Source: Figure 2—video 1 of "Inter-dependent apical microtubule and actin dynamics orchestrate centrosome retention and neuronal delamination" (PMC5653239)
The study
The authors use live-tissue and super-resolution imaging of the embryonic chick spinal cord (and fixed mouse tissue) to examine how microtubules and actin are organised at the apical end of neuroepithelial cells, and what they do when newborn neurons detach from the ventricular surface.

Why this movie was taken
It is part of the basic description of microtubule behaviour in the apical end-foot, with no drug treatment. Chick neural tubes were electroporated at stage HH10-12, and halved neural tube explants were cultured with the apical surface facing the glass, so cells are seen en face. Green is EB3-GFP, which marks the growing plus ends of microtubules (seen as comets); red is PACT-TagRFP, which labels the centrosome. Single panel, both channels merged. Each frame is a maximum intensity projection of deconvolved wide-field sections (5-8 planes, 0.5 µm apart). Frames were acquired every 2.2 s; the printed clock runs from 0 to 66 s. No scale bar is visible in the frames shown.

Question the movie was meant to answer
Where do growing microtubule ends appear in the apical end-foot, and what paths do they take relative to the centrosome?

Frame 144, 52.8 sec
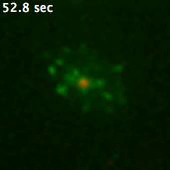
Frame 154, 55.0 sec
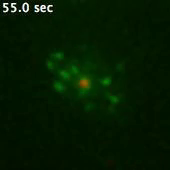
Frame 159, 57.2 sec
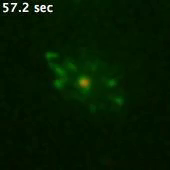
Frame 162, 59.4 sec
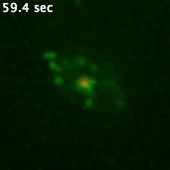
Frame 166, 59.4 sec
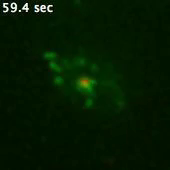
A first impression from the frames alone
Growing ends turn from a radial path onto the nearest edge and follow it to a corner. Seen: an EB3 comet from the burst before 44.0 s reaches the near edge. Its signal stretches along that edge by 48.4 s, then moves along it at 50.6, 52.8 and 55.0 s toward the corner. A later comet makes repeated edge-parallel steps at nearly constant distance from the centrosome (55.0-61.6 s), and another spot there lies lengthwise to the edge at 66.0 s. Inference: plus ends that meet the rim may bend and keep growing along the junctional cortex, joining a radial aster to a circumferential set. Against this, one or two steps are long, and a swinging filament or replacement by another end could look the same.

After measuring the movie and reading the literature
Growing microtubule tips turn and follow cell edge
In one chick neural-tube cell, four growing microtubule tips in 66 seconds ran along the same side to the same corner, one of them after a sharp turn off an outward path, which is the turning behaviour the source paper already reports in sister movies with a labelled actin rim.

In the apical end-foot of a chick neural progenitor, microtubules grow outward from a centrosome near the middle of the cell. The first reader thought that some growing ends, on reaching one side, stop moving outward and follow that side to a corner. What cannot be tested here should be said first: this movie labels neither the junction, the actin belt nor the microtubule shaft, so it shows moving ends, not bending filaments.

The moving ends do behave as described. The cited frames hold 11 real time points. One EB3 comet moves out from 12 to 27.6 px between 39.6 and 46.2 s. It then holds at 28-29 px for two time points while shifting along the edge, and reaches the upper-left corner by 57.2 s. As it turns, its signal lengthens and lies within 11 degrees of the edge. Across the whole movie four ends advance at least 10 px along this side, all to the same corner and none away, whatever detection setting is used. Straight comets that stop at the edge rarely do this in simulation, 0.09-0.14 per movie.

Several results limit the claim. Only one of the four shows a sharp turn from a traced outward path; one bends gently, and two are first linked just before the edge. Two later steps of the sharp turner have doubtful links. The comet at near-constant distance steps back at 63.8 s and may have come from the neighbouring rim. The side is not clearly the nearest. Simply lingering near the edge is no better than chance, and the kymograph signal is partly shared by ends inside the edge.

Direction is probably set by geometry. The perpendicular from the centrosome meets this edge near its lower end, so ends arrive leaning towards the far corner, and simulated straight comets share the bias.

The turning itself is published in the source paper: radial microtubules bend at the periphery and run along the actin cable, in 12 cells, with tracks in Figure 2C. Two of three independent sister movies show runs along labelled actin; the other was unresolved. Figure 2A, from this movie, shows only the first 10 s and only outward tracks. Fly epidermis shows the same zipping along borders, and a later model ends rim growth at sharp corners as a rule. What remains is one-way travel to one corner in one cell. This is a good extra example of a known behaviour, and interest is low.

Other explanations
1. Different radial ends replace one another along the edge (about 5% as the whole account; plausible for the steps at 52.8 or 57.2 s). Against: 0.09-0.14 long advances per simulated movie against 4 seen, and 4 remain even with links limited to 6 px. For: near-equal rival links. The simulation's comet density was only roughly matched.

2. A whole filament swings with its tip off the junction (about 3%). Against: A moves about 33 px while R grows from 28 to 44 px, so the filament must lengthen, and the spot lies along the edge. Not excluded without a lattice label.

3. Drift, repeated frames, bleaching (about 1%). Against: centrosome moves 2.8 px in total over 39.6-66 s; repeats removed; bleaching smooth.

4. Travel in depth seen in projection (about 3%). Not testable here. Against: ends follow the actin rim in two sister movies.

5. Rim filaments that never turned, or came from another edge. Possible for comet B and not excluded for the two runs first linked at R 22; not for A.

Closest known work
Nearest: PMC5653239, the source (opened in part): same tissue, label and event, with actin marked. Left over: that in this one cell the runs are one-way and end at one acute corner.
PMC5093320 (opened in part): EB1 comets in Drosophila epidermis zip along the border, most often below 30 deg, and undergo catastrophe most often above 60 deg. Same behaviour; differs in organism, and comet A here turned after about 64 deg (one event).
PMC7920549 (opened in part): model in which microtubules zip along borders and must undergo catastrophe at the ellipse tip or a sharp corner, said to mirror in vivo. Same end point, but as an imposed rule with minus ends on the boundary.
PMC6216294 (abstract only): catastrophe at fission yeast cell ends; a distant parallel.

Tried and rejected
Dwell near the edge as evidence: shuffles reach 10 runs of >=4 points against 9 seen.
Kymograph asymmetry alone: also present 9 px inside the edge (0.42), as an oblique radial fan would give.
Direction alone: simulated straight comets held at the edge also move towards the corner, 17.3 steps against 8.4.
Fig 4-video 1: weak asymmetry, no followable tracks.
Video 4 bottom edge: no directed run (asymmetry -0.11, p 0.88).
Feeding of the corner from the top edge: one track with backward steps and rival links; dropped.
Literature searches for corner or tricellular targeting of growing ends found no matching live-imaging report.

